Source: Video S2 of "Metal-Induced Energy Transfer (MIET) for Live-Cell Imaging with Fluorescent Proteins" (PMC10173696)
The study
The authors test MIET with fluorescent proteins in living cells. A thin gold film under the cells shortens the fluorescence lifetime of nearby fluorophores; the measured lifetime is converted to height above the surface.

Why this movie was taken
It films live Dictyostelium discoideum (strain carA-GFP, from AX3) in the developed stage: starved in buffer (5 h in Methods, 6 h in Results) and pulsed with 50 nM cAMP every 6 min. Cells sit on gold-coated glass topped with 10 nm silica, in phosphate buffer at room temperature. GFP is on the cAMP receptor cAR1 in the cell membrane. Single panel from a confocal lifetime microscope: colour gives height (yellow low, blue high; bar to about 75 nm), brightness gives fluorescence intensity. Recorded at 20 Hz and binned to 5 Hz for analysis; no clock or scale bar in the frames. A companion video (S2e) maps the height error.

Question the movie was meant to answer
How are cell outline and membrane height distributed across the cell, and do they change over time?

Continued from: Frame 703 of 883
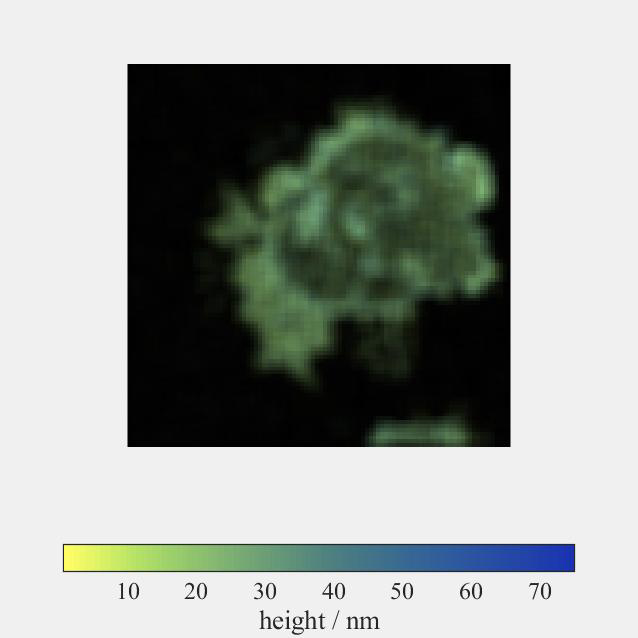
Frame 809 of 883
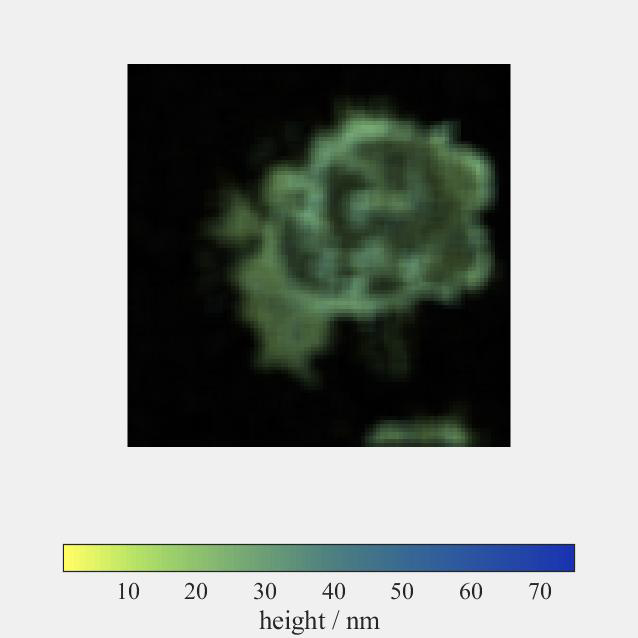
The cell finishes joining its side lobe to the upper pseudopod, so the stalled fusion did resume. The notch between them fills mostly early and its margin becomes nearly continuous. The dim base then spreads through the lobe, leaving a thin bright rim, as if cytoplasm followed the advance. The lobe's outer reach hardly changes, so actin growth probably stayed focused on the flank. A small spike appears at the upper shoulder and reads several nanometres higher than the rim, perhaps newly extended membrane, though it covers few pixels. The newest pseudopod's pointed corner draws back and rounds off.

Underneath, the bar and neighbouring spot give way to branched ridges separated by dim belts, which suggests continuing cortical remodelling.

The inner ridge sharpens while the flap and spikes dim. This resembles the drift before frame 627, so focus remains the likelier cause. The tongue's stub also thins, but the flap keeps its outline and the rear has not retracted.

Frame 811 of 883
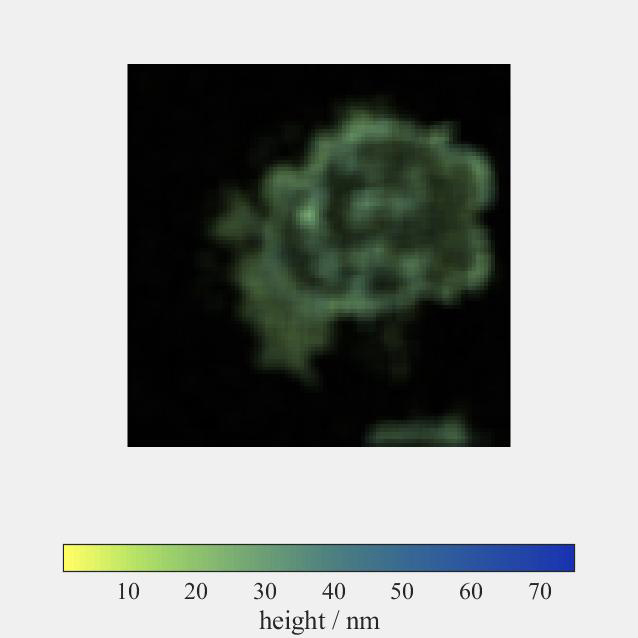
The cell keeps its footprint while cAR1-GFP signal suddenly concentrates in one small spot on the inner ridge, just inside the spiky margin. That part of the ridge was already about twice as bright as the cell average, and within two frames it gains roughly a fifth more, too fast for new receptor synthesis. It reads 1–2 nm lower than the ridge did there just before, which is close to the ridge's own frame-to-frame scatter, so no real change in height is established. The reading gives no support for reduced quenching as the cause, unlike my suggestion for earlier raised patches. More receptor-bearing membrane in that place would fit, perhaps a vesicle arriving at the base or a tight fold, but a stray fluorescent particle is also possible.

The rest of the cell and its neighbour dim together, so brightness has probably been rescaled to the new brightest point; the tongue's fainter stub is therefore not evidence of retraction. The joined front, branched basal ridges, dim pocket at the tongue's root and anchored flap all persist.

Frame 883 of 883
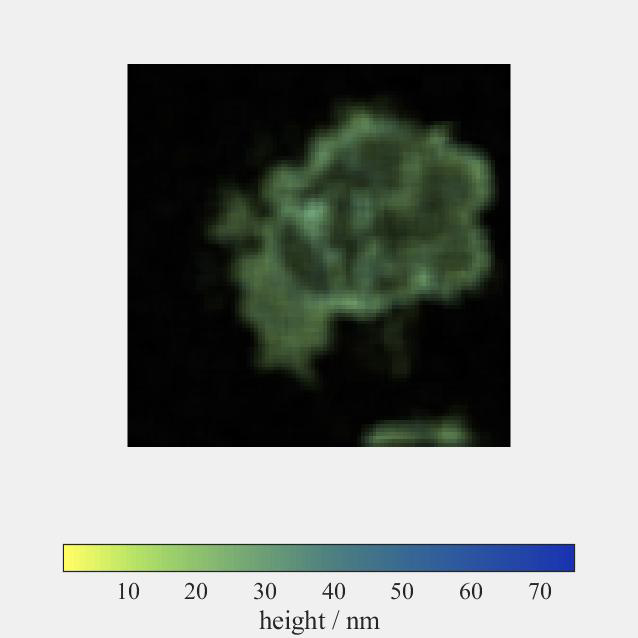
The cell ends the movie remodelling its underside within an almost fixed footprint: the joined front makes no net advance, and the flap and spikes stay anchored. The compact spot on the inner ridge first elongates, then gives way by mid-interval to a broader patch reading several nanometres higher than the flap, which persists while changing shape. A passing vesicle or particle remains possible for the first spot, but the lasting patch fits a membrane fold or local lift, where weaker quenching may add brightness.

Below it, the dim crescent inside the flap becomes a clearer oval pocket bounded by a ridge, while the pocket at the tongue's root fills in. The central ridges break into bars, so cortical remodelling probably continues without persistent basal structures. Their softening at the very end begins in a single step at frame 873, together with a brighter flap and a drop of 1–1.5 nm in this cell and its neighbour. That repeats the pattern of frames 443 and 627, so it is probably another focus reset and not tighter adhesion.

Across the movie the cell reshaped its front repeatedly without retracting the flap, so the predicted rear and directed migration were never confirmed.

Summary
A starved Dictyostelium amoeba repeatedly rebuilds its front while its flap stays anchored. cAR1-GFP marks the membrane; nearby gold quenches it, so lifetime reports the gap beneath the cell. Branched actin growth probably extends thin folds, which cytoplasm then fills; actin is unlabelled.

Times assume one frame per 5 Hz bin, about 177 s in total. Two pseudopods grow by frame 127 (25 s), enlarging the footprint by about a quarter, and fuse by frame 229 (46 s); area then changes little. After a pause, a narrow projection emerges by frame 379 (76 s) and widens by frame 423 (84 s). The trailing strand fades to a remnant from about frame 430 (86 s). By frame 513 (102 s) the newest pseudopod dominates while older ones shrink. A side lobe appears by frame 643 (128 s), as the upper tip withdraws, and joins the upper pseudopod by frame 809 (162 s). The old tongue thins to a faint remnant, and the dim cell base shifts towards the new front. Basal patches rearrange throughout, but the flap never retracts, so full migration is not shown.

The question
Largely answered for shape, partly for height. Pseudopods extend, fuse and shrink on one side while the flap's outline stays fixed (frames 1, 379, 513, 671, 883). Most of the base reads roughly 20–30 nm; a vegetative cell in a companion video reads about 48 nm. The flap and settled margins are generally low, whereas the inner ridge, basal patches and new tips read about 2–6 nm higher (513, 671, 883), and these local differences change. The cell-wide decline, from about 28 to 24 nm, is not reliable: it comes in steps of 1–2 nm at frames 247, 443, 627 and 873, each shared by the neighbour and accompanied by sudden flap brightening, probably focus resets. The error map falls from about 7 nm per point at the start to 2 nm late on, so early local differences need averaging over many points.

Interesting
1. New membrane starts 2–4 nm above the base. It settles within about 10 s in the first protrusions (frames 1–53) and partly in frames 379–423, but membrane added in 443–671 mostly stayed raised over that time, although the tip at 513 came down. Membrane may advance before adhering. Confidence is moderate for the raised start, low for general settling; compare tip heights across many protrusions, using cells lacking adhesion proteins such as talin A.

2. Basal patches and ridges form and dissolve, some several nanometres high (513, 671, 883). They could be cortical remodelling, vesicles or folds; focus drift also changes their contrast. Confidence is high that the pattern changes, low about its cause. Image actin and a vesicle marker with MIET under focus lock, then inhibit Arp2/3.

3. The dim base shifts forward while the flap stays and the tongue leaves a thin remnant (1 versus 883). In other work substrate adhesion falls at least tenfold in the first 6 h of development (PMC4172474), so this firm hold is notable. The body may move over its adhesions before the rear releases. Confidence is moderate; film longer, with myosin II and volume imaging, and compare myosin II-null cells.

